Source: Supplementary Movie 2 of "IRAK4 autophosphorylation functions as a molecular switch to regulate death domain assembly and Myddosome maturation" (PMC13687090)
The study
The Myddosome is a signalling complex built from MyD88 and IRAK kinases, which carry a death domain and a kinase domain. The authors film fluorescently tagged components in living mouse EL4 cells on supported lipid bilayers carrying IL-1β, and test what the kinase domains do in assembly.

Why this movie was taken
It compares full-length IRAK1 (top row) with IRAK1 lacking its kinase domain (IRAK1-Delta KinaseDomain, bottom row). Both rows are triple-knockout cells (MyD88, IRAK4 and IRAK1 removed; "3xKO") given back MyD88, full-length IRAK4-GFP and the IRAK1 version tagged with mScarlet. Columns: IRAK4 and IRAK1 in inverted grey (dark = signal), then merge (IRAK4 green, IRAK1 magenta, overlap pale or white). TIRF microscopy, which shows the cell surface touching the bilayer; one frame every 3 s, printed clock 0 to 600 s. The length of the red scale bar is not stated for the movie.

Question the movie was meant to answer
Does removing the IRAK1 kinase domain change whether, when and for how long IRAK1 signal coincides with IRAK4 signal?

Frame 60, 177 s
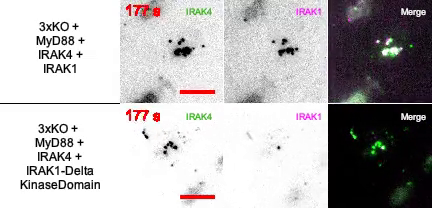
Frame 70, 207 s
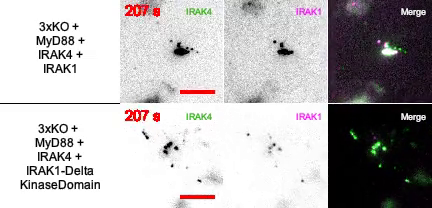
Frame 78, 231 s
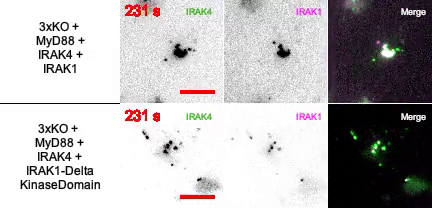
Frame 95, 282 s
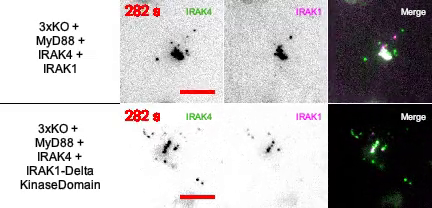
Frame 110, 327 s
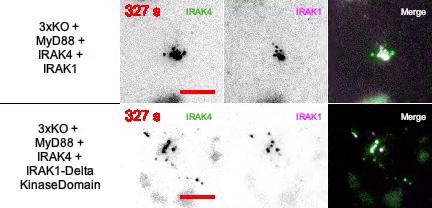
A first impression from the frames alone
Two adjacent anchored assemblies with similar IRAK4 behave oppositely toward IRAK1-ΔKD. Seen: one punctum carries IRAK1-ΔKD at about 171-270 s, 303-318 s and 357-546 s, with gaps between. Its neighbour, present from about 228 s with comparable IRAK4, never clearly carries it. Inference: IRAK4 amount does not by itself set IRAK1 competence. The assemblies may differ in MyD88:IRAK4 stoichiometry, in free death-domain surface, or in access to cytosol. The on/off pattern at a fixed site argues against lateral movement as the cause but not against mScarlet blinking or axial motion.

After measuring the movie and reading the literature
Neighbouring signalling clusters differ in capturing IRAK1
In one pair of fixed IRAK4 clusters, one repeatedly gained and lost truncated IRAK1 while its neighbour, dimmer in IRAK4 for much of the time, showed almost none; the source group has already reported that only a subset of such assemblies recruits IRAK1.

Three tests that the mechanism needs cannot be run here: bleaching recovery of truncated IRAK1, a single-molecule calibration, and a MyD88 channel. What follows is what was seen in one pair of spots.

Both spots come to rest a few pixels apart, away from the main cluster. At spot A truncated IRAK1 is strong early, almost gone at 273-300 s, strong at 303-318 s, dim at 321-354 s, strong at 357-546 s, then dim. The first reader's timing is right, although the later gaps are dim rather than empty.

The neighbour, B, needs correction. It is separate only from about 270 s; earlier doublets sit on A and merge with it. At first it holds about half of A's IRAK4 signal, with A saturated on the display, and the two are similar only from about 360 s. In 27 matched frames of this one pair A's IRAK1 is 886 and B's 41, and the contrast holds in 19 frames with B the brighter. B still averages about 7% of A's IRAK1 and shows a faint spot at 312-315 s.

The inference that IRAK4 amount does not set IRAK1 loading is only partly supported. Across the row, all 13 tracks with IRAK4 above 1000 are IRAK1-positive in at least 46% of frames, and all 9 dimmer tracks in 17% or fewer; B (901) is among the dim tracks, A (1238) among the bright. So brightness mostly predicts loading here, and only the late matched frames escape it. The rule is weaker with full-length IRAK1 (rho 0.47 in S2, 0.085 in S5).

Focus or illumination does not explain most changes at A, since its IRAK4 is steady and the main cluster does not follow. The first gap is weaker, because the cell body withdraws and A's IRAK4 falls by about a quarter. A and B also covary weakly. Blinking, or an unresolved second assembly at A, remains possible.

Negative and positive tracks coexist in three other opened movies, but on-off-on scores also occur in 3 of 41 tracks of kinase-dead rows, so they are partly noise. No other opened movie has truncated IRAK1.

The source paper scores this variation in bulk (5.36% of wild-type IRAK4 puncta hold IRAK1 stably), and the 2021 paper states that only a subset of assemblies recruits IRAK4/1. The main figures could not be viewed. What is left is apparent regain of truncated IRAK1 at 1 fixed site, where full-length IRAK1 did not recover after bleaching: a lead for FRAP and not a finding.

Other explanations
1. mScarlet-i blinking or bleaching makes the gaps (about 25%). For: one-frame steps (-783 at f108). Against: several molecules would have to go dark together for about 30 s and return. Not testable here; does not explain B.
2. Axial movement, focus or illumination (about 5%). Against: IRAK4 at A changes little at f108, f120, f184 (1527 to 1745, 1655 to 1535, 959 to 941); main-cluster IRAK1 does not follow (rho -0.02). For: at f91-92 the cell body withdraws and A's IRAK4 falls about 25% (2019 to 1520), and A's IRAK1 covaries weakly with background, so the first and emptiest gap may be partly contact loss.
3. An IRAK1-bearing assembly entering and leaving A's unresolved spot (about 10%). For: doublets coalescing with A at f67, 70, 77-80, 87-89; IRAK1 centroid lies about 0.3-0.5 px from IRAK4's, though sub-pixel registration was not measured. Against: no doublet seen at later changes in sampled frames.
4. B belongs to a different cell with little IRAK1-DeltaKD: cannot be tested, outlines are not visible.
5. Bleed-through: excluded as the cause, since A's IRAK1 changes several-fold at steady IRAK4.

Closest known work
PMC8105725 (opened), nearest: same laboratory and assay; 'only a subset of MyD88 assemblies recruits IRAK4/1', size matters, IRAK1 recruitment time 41.3 +/- 37.5 s. Differs: full-length IRAK1, MyD88 as reference; IRAK1 in assembled Myddosomes recovers under 20% in 60 s after bleaching. Left as new: apparent loss and regain of IRAK1-DeltaKD at one anchored site (1 site).
PMC13687090 (source, opened): pooled fractions and lifetimes.
PMC10561168 (opened): TRAF6/HOIL1-positive puncta are a larger-sized subset; different components.
PMC6166714, PMC5825206, PMC7054835: search results only, not opened.

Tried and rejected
Frame duplication (none); panel misregistration above 1 px; global focus or illumination change; drift of A or B after 270 s (about 1-2 px). S1 top row rejected as a replicate. Automatic on-off-on counts rejected as strong evidence: the S2 bottom threshold (51) scores B as 35% on, against 0% at threshold 250, and kinase-dead rows also score. One mScarlet blinking search found nothing on mScarlet-i.

